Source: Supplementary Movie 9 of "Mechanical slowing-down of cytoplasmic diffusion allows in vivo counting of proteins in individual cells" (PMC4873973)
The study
The authors build a soft silicone (PDMS) microfluidic chip for imaging live Escherichia coli taken straight from liquid culture. A pressurised control channel pushes a flexible membrane down onto a glass coverslip across a flow channel. The pressure on this valve and the pressure driving the cell suspension are set separately, so the valve can be open, closed or half-open.

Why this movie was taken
It shows the chip run continuously ("video mode") with the valve half-open and both pressures on, instead of cycling through trapping and imaging. The cells express GFP and appear bright on black; GFP here simply marks the cells. Single greyscale fluorescence panel, looking at the region under the valve. 500 frames, played in real time; the frame interval is not stated and no clock is printed. Effective magnification 60×; no scale bar is visible in the first and last frames (roughly 0.27 µm per pixel, estimated from the pixel size given for 250×).

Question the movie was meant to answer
How do cells behave under the half-open valve, and how well can they be viewed there during continuous running?

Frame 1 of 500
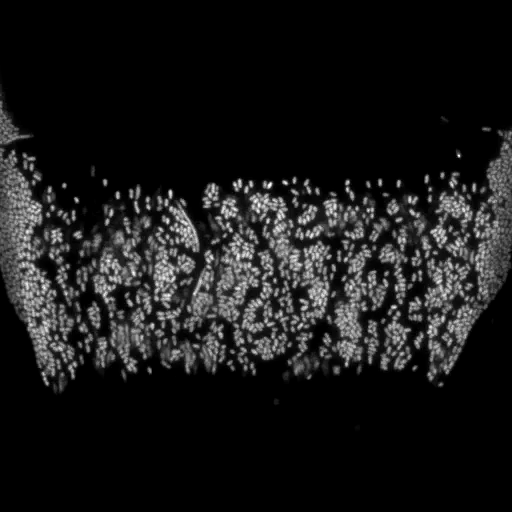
The system is a live population of *Escherichia coli*, rods a few micrometres long, carried from liquid culture into the gap between a flexible PDMS membrane and glass. In free suspension the cells tumble and drift through the focal plane. Under the half-lowered membrane the gap is probably close to one cell width, so the rods must lie flat and rub against both surfaces while the driving pressure pushes medium and new cells past them. The GFP is cytoplasmic filler that marks each cell body. The movie tests whether cells here are held, creep or stream through, and whether they stay sharp enough to view.

At this moment the valve holds a crowded, mostly single layer of cells. Most rods are crisply outlined, so they moved little during the exposure, but patches are smeared along the channel's presumed flow axis, suggesting that groups are slipping while neighbours stay put. Clusters separated by cell-free lanes fit uneven grip and cells jamming behind one another. A few greatly elongated cells, probably filaments that grew without dividing, border packed groups and may act as barriers. Cells are packed tightest at the two lateral margins. Few are visible outside the valve, where they may be too fast or out of focus. One frame cannot give flow direction.

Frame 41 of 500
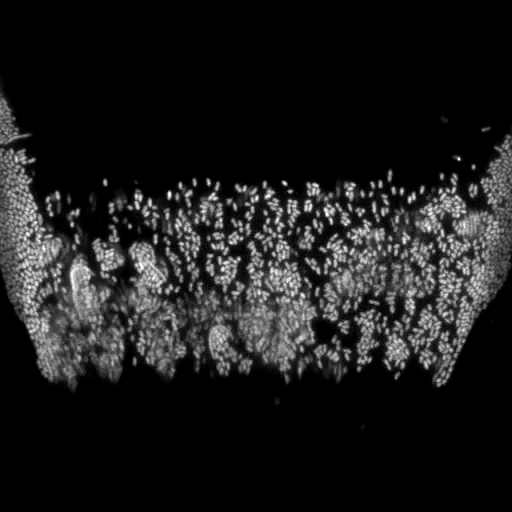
The cells under the half-open valve are flowing through, and the filaments show the direction. A straight filament and a curved one both advance from the broader edge of the valve toward the narrower one, at roughly half a micrometre per frame or less. The straight one leaves the viewed band, and another filament enters behind them. The curved filament folds into a hairpin with its bend upstream, over a tightly packed raft of short rods, and creeps on slowly. Faster medium and cells probably drape it around a raft held back by friction with membrane and glass. Filaments are therefore moving collectors of cells rather than the fixed barriers I suggested.

The short rods turn over much faster. Most patches of them are rearranged from one frame to the next, and a smear rarely persists in the same place, so they probably advance in brief jerks; sharp rods in successive frames are mostly different rods. The dense lateral margins stay put, including a filament on one flank, so cells there are probably pinched in a shallower gap. A small raft just inside the inlet beside one margin also keeps its place.

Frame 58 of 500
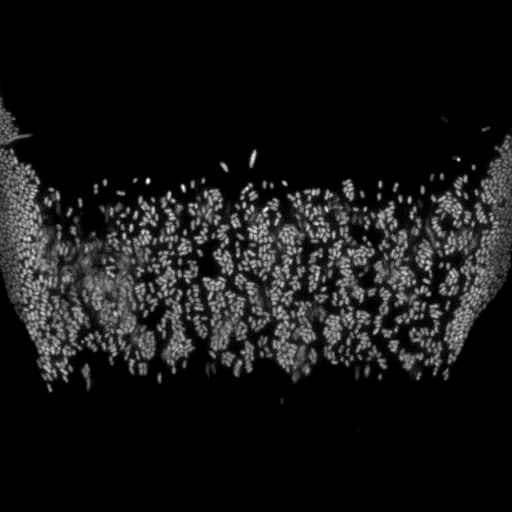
The half-open valve lets a few filament-capped rafts creep slowly and then releases them suddenly, while loose rods jerk past. The hairpin filament and the rods beneath it barely advance, then vanish between closely spaced views, as does a second curved filament that had slowed near the outlet with its tail already protruding. A third filament, first aligned obliquely, swings crosswise, arches over rods and is also gone. The three leave within a few frames of one another, around frames 53 to 56, and broad smearing among cells on that flank accompanies the departures, then most rods there are sharp again. Probably drag builds behind a friction-held raft until it slips, and cells leaving the shallow gap are swept away too fast to see.

The lateral margins and some single rods in the sparse inlet fringe keep their places, while other fringe rods are replaced, so pinned and moving cells coexist. A larger, brighter cell, about twice a rod's length, arrives within one frame near frame 55 and now sits stationary just upstream; it may be too thick to enter, wedging where the roof begins to descend.

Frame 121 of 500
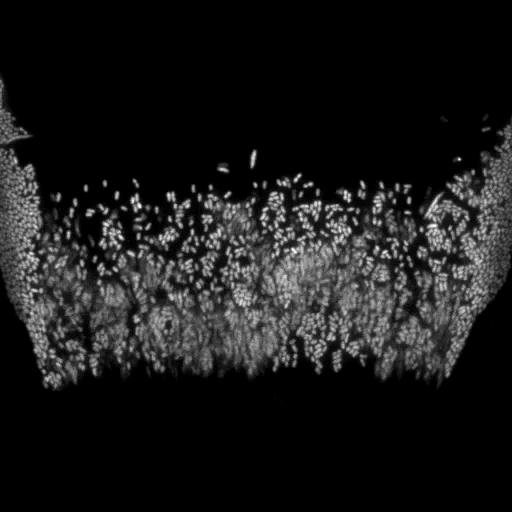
The layer under the valve keeps turning over through local slips, and by now one slip spans much of its outlet half, the broadest so far. Streaks along the flow replace single rods there, while most rods nearer the inlet stay sharp. Earlier slips, including fairly broad ones around frames 75 and 113, covered less, appeared in different places and gave way to sharper layers by the next frame. In the frame just before, smearing lay on one outlet flank and in the middle. Loss of support from a departing raft, a push from cells surging in behind, or a small pressure or membrane fluctuation could each spread the slip. One sharp raft at the outlet amid moving neighbours argues against uniform lifting of the roof.

A new filament lies obliquely at the inlet beside a lateral margin, against the small raft that has kept its place there since early in the movie. That raft borders a cell-free spot, possibly where a tiny bump or particle pins it. The large cell upstream has not moved, and a smaller neighbour only swivelled, so both are probably held by a surface. The outer margins stay pinned, while their inner edges, especially near the outlet, gain and lose cells.

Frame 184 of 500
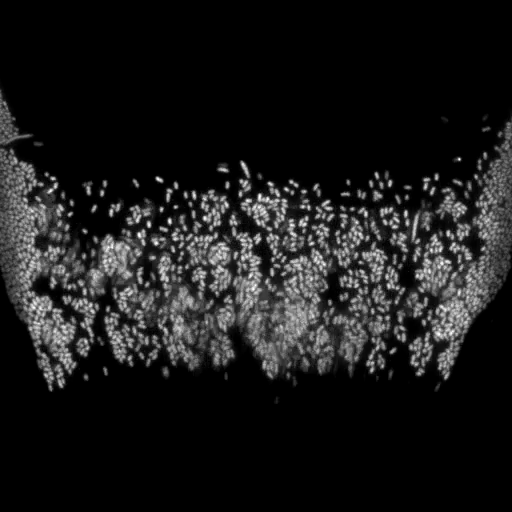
The layer re-forms within a single frame of the large slip, then another slip smears nearly the whole outlet edge four frames later and clears just as fast. Broad slips recur around frames 155 and 175, and a smaller one now smears the central outlet. Yielding is thus a series of separate jerks, each stopped almost at once, though pressure fluctuations could still trigger them.

A bright filament shows how a held raft sheds a cell. It curves around a raft at the central inlet, slips off its downstream end, folds crosswise over a mid-valve raft, then straightens and leaves by the outlet, covering most of the valve in about ten frames. The inlet raft stays behind, around a small cell-free spot, so it is probably anchored there.

By contrast, the filament near one margin swung into line with the flow and then stayed near the inlet, tilting slightly while neighbouring rods were replaced. It is probably stuck at one point, so my view of filaments as moving collectors was too general; some are held. The large upstream cell pivoted in one sudden step and came to rest closer to the inlet, so its hold is loose. The outer margins remain pinned.

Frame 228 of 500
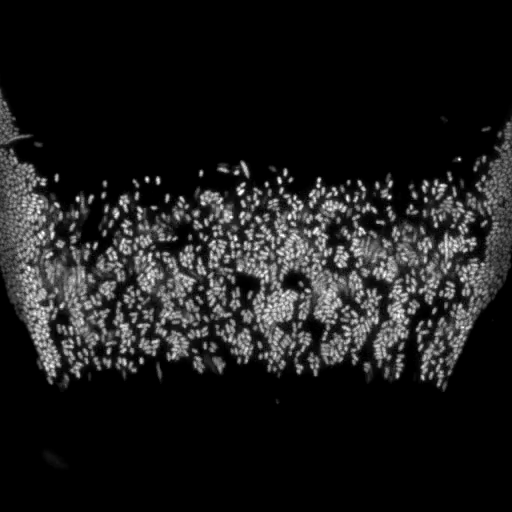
The layer stays in a turnover regime: rafts slip locally for about a frame and are replaced by new rods. Smears flicker over both outlet flanks, the centre and mid-valve in no fixed sequence, and one slip around frame 209 crosses most of the outlet half, though less completely than the earlier ones. Rods elsewhere stay sharp through most of these slips, which argues against one roof movement freeing all the rafts and fits local yielding, probably set by small differences in grip and crowding. By now two cell-free pockets lie just upstream of a compact, sharp raft where rods were recently smeared. Such voids probably form when one raft advances faster than the cells behind it.

The filament near one margin is not fixed at a point as I suggested. It edges sideways toward the margin and slightly downstream, about its own length overall, then nearly stalls while short rods turn over around it. Neighbouring rafts, including the held raft at the inlet beside it, may have steered it into the shallower gap there. The outer margins, the two held inlet rafts and the large upstream cell stay in place.

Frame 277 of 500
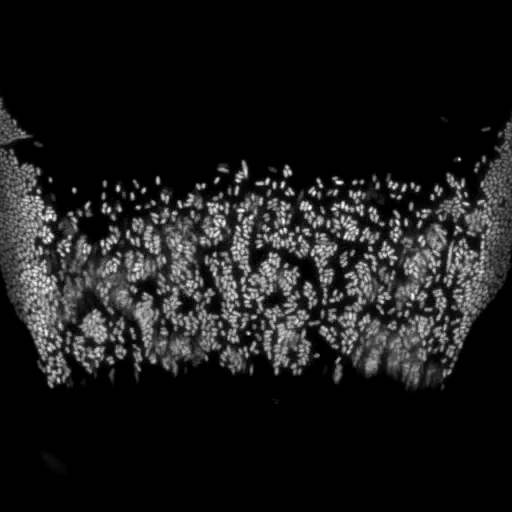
The rafts under the valve go through repeated broad unjamming, with slips around frames 238, 253, 257, 261 and 265 to 267, each smearing a different part of the outlet half or mid-valve for about one frame. The slip around frame 257 lies mainly on the flank of the held filament and the one at 267 on the opposite flank, and between them most rods are sharp. The slips share no clear direction of travel here, so each raft probably yields where its own grip fails, though a pressure pulse shaking several weak spots cannot be excluded. A whole-roof movement fits poorly, because other rods stay sharp throughout.

The two cell-free pockets soon fill. By now the central layer is arranged in flow-aligned columns and clusters separated by branching lanes, but it covers about as much of the gap as before, so the rods have been regrouped rather than drained. A new slip smears the outlet on the filament's flank. The filament rocks but hardly advances, and the outer margins, held inlet rafts and large upstream cell remain in place.

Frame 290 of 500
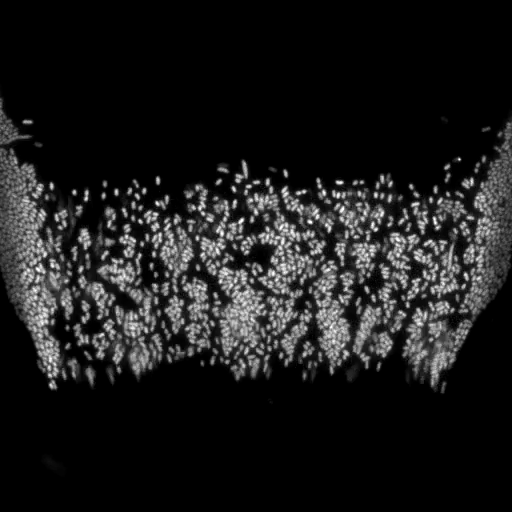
The rafts yield in quick succession, making this the most restless stretch so far: about a third of the frames carry a broad slip. The flank opposite the held filament smears first, then in the next frame a slip blurs rods in a crosswise band over much of mid-valve, while many rods at the outlet edge and most near the inlet stay sharp. The layer is sharp again at once. A few frames later patches slip on both outlet flanks and in the middle, then mainly on the filament's flank and in the centre, and a last broad slip crosses the middle and the opposite flank. Mid-valve rafts can therefore yield while cells downstream still hold, so loss of support at the outlet is not required. A brief pressure pulse could shake many weakly gripped rods together, and a camera reading row by row could turn such a jerk into a band.

By now mostly sharp rods fill the centre, forming a compact raft near the central outlet with a cell-free pocket upstream. The filament hardly advances, and the outer margins, held inlet rafts and large upstream cell stay in place, so grip there withstands whatever frees the middle.

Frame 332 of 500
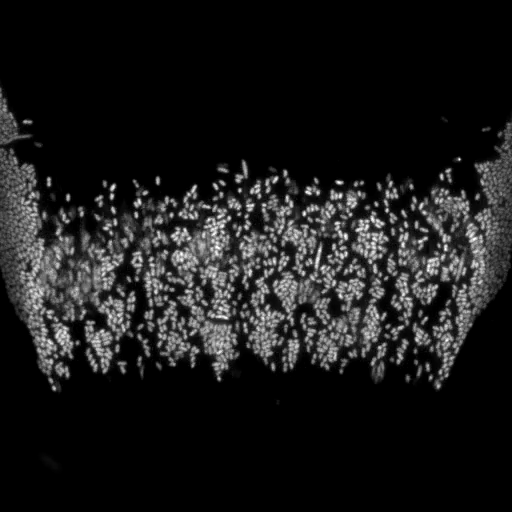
Local yielding and re-jamming continue, with broad slips around frames 297, 305, 313 and 320. The first two blur rods mainly on the flank opposite the held filament while the other half stays mostly sharp; the third reaches across much of the outlet half. Each gives way to a sharper layer within a frame or two. One-sided yielding again argues against a whole-roof movement.

A new filament enters obliquely at the central inlet, swings across the flow axis and becomes nearly aligned. It moves quickly at first, then at a creep toward mid-valve, without folding over a raft, probably because cells around it move at similar speeds. Near the outlet, a bright elongated cell lies crosswise behind a compact raft, separated by a thin gap that probably opened as the raft pulled ahead.

On the margin beside the held filament, bright rods pack onto the inner edge as a column whose upstream end now forms a step. The dimmer outer cells behind it do not move, so the margin is probably gaining fresh arrivals rather than shifting as a block. The filament edges slightly downstream; the opposite outer margin, held inlet rafts and large upstream cell hold.

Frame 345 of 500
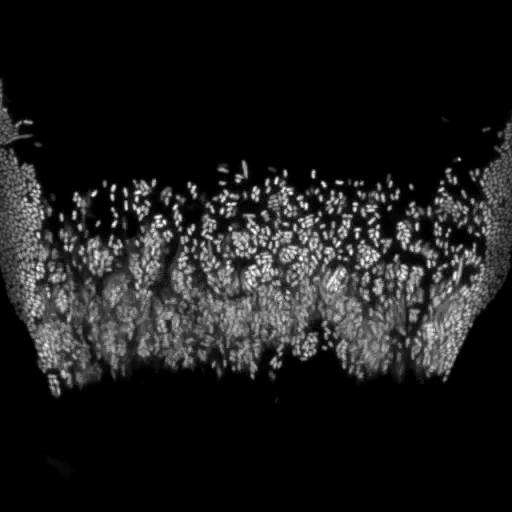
The rafts undergo another near full-width slip, the broadest of the movie so far. A broad central outlet slip around frame 335 precedes it, and voids then open on the flank opposite the held filament. There a raft holds near the outlet beside a cell-free void, then disappears as the void closes.

Smearing lies on both flanks in the frame before; within one frame it spans nearly the whole outlet half, while inlet rods stay mostly sharp and thin out, leaving gaps. This fits cells surging downstream faster than they are replaced. So rapid a spread could be one flank's release destabilising its neighbours, but a pressure pulse or slight roof lift at the outlet is also plausible. Rods visible through haze could have held still for part of the exposure and slipped for the rest, or could overlap.

The newer filament creeps on and tilts, ending in a bundle of aligned cells. On the margin opposite the held filament, a block of packed bright cells joins the inner edge within one frame near 341 and is worn away again by now. The margin beside the filament loses its stepped corner and smears along its inner edge. Both margins therefore exchange cells only at their edges. The large upstream cell and held inlet rafts stay.

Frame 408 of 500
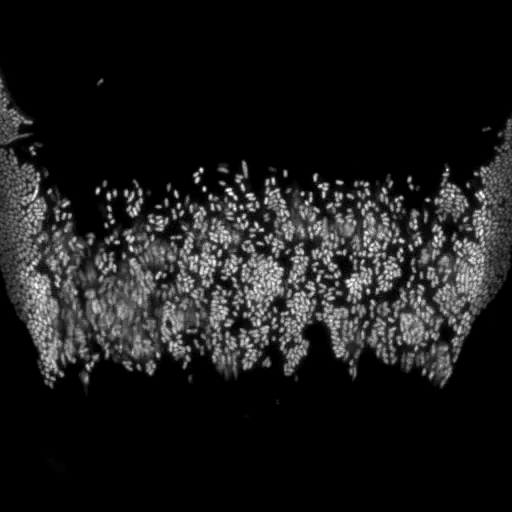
The broad slip jams again within a frame, but further broad slips follow around frames 348, 351, 361 and 402, with local yielding between them. The outlet flank opposite the formerly held filament smears often and is smeared again now, beside a cell-free inlet patch, so it may be draining faster than cells arrive. Other slips cross the filament's flank and mid-valve.

Filaments again gather rods. The newer filament swings crosswise and drapes over a compact raft near the outlet; the two advance together and are gone soon after frame 371. Another enters near frame 378, folded over the held raft beside the inlet margin with its bend just below a small bright object. It then slides off along the margin, lies against the margin's inner edge for about twenty frames and leaves, while the raft stays.

The long-held filament can be followed beside aligned rods until about frame 358, then is no longer distinguishable as its flank keeps slipping, so its hold was probably only temporary. Aligned rods have since thickened that margin's inner edge. The outer margins and large upstream cell hold, while notches at the central outlet suggest that rafts have broken away.

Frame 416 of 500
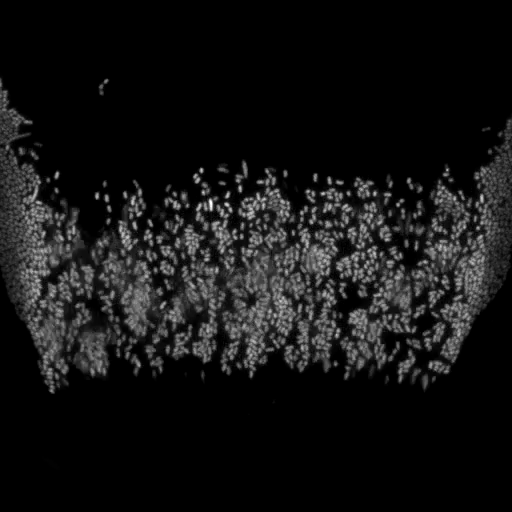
The rafts now pass cells out through a rapid series of local slips, each closing or opening voids. The flank that seemed to be draining calms first, with its smearing shrinking to the outlet. At the central notch, smeared cells crowd the apex and the notch soon fills, probably because cells behind surge into space left by departed rafts.

Slipping then appears mid-valve and at the outlet on the former filament's flank. After a nearly sharp layer, that outlet flank blurs again more broadly. Cell-free pockets and crosswise rods are left there, and the margin's outlet tip is eroded, as expected if rafts left faster than they were replaced. The opposite flank's inlet gap narrows but persists, so my draining idea was at most briefly true.

The outer margins, large upstream cell and raft behind the small object hold. Far upstream, a lone rod is joined by others in a stationary chain, probably stuck to a surface. The final dimming includes the pinned margins, so it is probably illumination, not GFP loss.

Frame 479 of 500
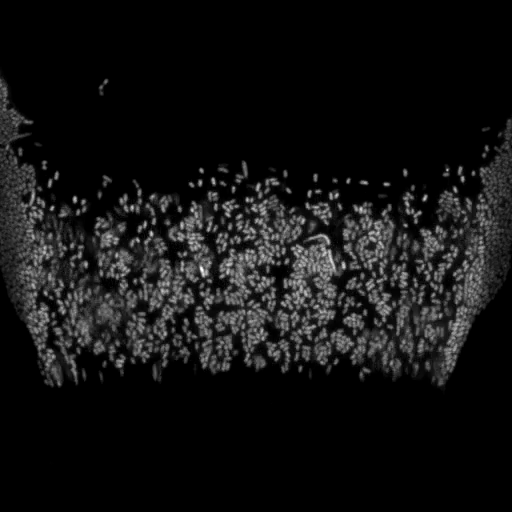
The rods keep slipping and re-jamming, and one unusually bright rod shows how uneven the motion is. It moves about 18 µm downstream, six or seven body lengths, in just over sixty frames, while the rods around it are replaced again and again and smears come and go on both flanks and across the centre. Its own stronger grip on roof or glass probably slows it, while its neighbours slip past. Its steps vary but never stop for long, so for this cell a jam means creep rather than arrest.

Smeared cells refill the void on the former filament's flank, and that margin's eroded outlet tip is rebuilt; the opposite flank's inlet gap also fills. The layer covers about as much of the gap as before, so supply still roughly matches loss. Broad slips, as around frames 425 and 472, are rarer than earlier.

A filament enters folded over a raft, becomes almost flow-aligned, then folds over a compact mid-valve raft. If it is one cell, it probably slid off the first raft before the next caught it. Most rods are now sharp; the outer margins, held inlet rafts and large upstream cell stay.

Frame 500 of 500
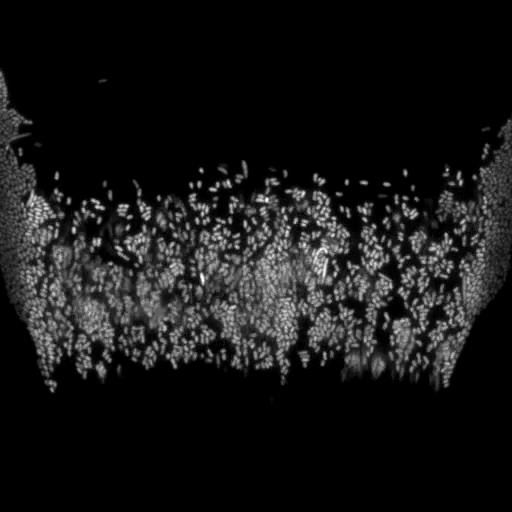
The rafts end the movie still slipping and re-jamming, while the unusually bright rod advances no more than about one body length, slower than before, as voids and smeared rods come and go beside it; its own grip probably dominates. The filament likewise tightens into a narrow hairpin and nearly stalls as rods around it are replaced.

After the bright rod's side of the valve opens into voids, brief slips refill it. They smear its outlet flank, the centre and mid-valve in changing order, the widest around frame 497, and most clear within a frame. No steady travel toward the inlet emerges, so the order does not show that lost downstream support sets them off.

The far-upstream chain abruptly leaves near frame 485; a lone rod appears there at the end, so that attachment was weak. The outer margins, the two held inlet rafts and the large upstream cell hold. The half-open valve thus slows cells enough to view most individually in any one frame, but most central rods are not the same ones in the next, and it does not keep every patch sharp.

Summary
*E. coli* rods are pushed by medium through a thin gap under the half-lowered membrane, where probable friction with roof, glass and neighbours slows them into a mostly single layer. Filaments show net movement from the broad edge to the narrow one (frames 1–58). The layer turns over by brief slips: smears usually last one frame, and most central patches are rearranged between successive frames. Broad outlet slips occur around frames 121, 125, 281, 313, 345 (the broadest), 348 and 351, with smaller ones throughout. The two flanks rarely slip together, and smearing is coherent over only about 13–26 µm across the channel, which favours local yielding over lifting of the whole roof, though pressure pulses remain possible for the broadest slips. Voids open and refill while coverage stays nearly constant, so supply roughly matches loss. Some cells are held much longer: the outer margins to frame 500, two small rafts just inside the inlet for hundreds of frames, and a large cell just upstream from frame 55. Filaments and one bright rod creep at about 0.5 µm per frame or less while short rods pass them; one filament stayed near a margin from about frame 113 to 358.

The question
The movie answers this partly. Under the half-open valve, cells keep passing through but are slowed, flattened into a thin layer and moved intermittently: they jam, slip and leave. Frames 41–58 show passage and release, and frames 121, 345 and 351 show broad slips. Most cells can be outlined individually at most moments (frames 1, 290, 479), but slipping patches smear, and frame 345 loses most of the outlet half for that one frame. Only the outer margins and a few anchored cells near the inlet are held reliably. Viewing is therefore good for snapshots of many cells and poor for following one central cell. The study's cycling movie (Supplementary Movie 1) agrees: its half-open layer keeps rearranging, whereas full closure holds the rods still. Without a printed clock or pressure readings, speeds and residence times in seconds cannot be measured.

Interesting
1. Held cells dim while passing cells do not. Relative to central cells, one outer margin falls from about 1.3 to 0.85 in brightness over the movie, and the two held inlet rafts fall to roughly 60% of their starting ratio; fresh cells arrive unbleached. A separate drop of about a quarter at frames 415–416 hits margins and centre alike and is probably illumination. Confidence in bleaching of long-held cells is fairly high; physiological decline could contribute. Test: vary light dose and check whether dimming tracks residence time.

2. Smearing tends to pass downstream: a patch nearer the inlet is followed by one nearer the outlet in the next frame more often than the reverse, so a released raft may push those ahead of it rather than remove support from those behind, although camera readout order could mimic this. Driven particles in other constrictions also flow intermittently through temporary clogs (PMC9262925). Confidence is high for intermittency, low for the mechanism. Test: track velocities at high frame rate with synchronised pressure recording, varying cell density and valve pressure.

3. A few spots hold cells repeatedly: both held inlet rafts border a small cell-free spot, and filaments drape over them (frames 152 and 378). A bump or trapped particle may pin them. The gap may also retain long or thick cells, biasing what is viewed. Confidence is moderate for fixed spots, low for their cause. Test: image the empty valve, and compare transit times of normal, filamentous and widened cells.

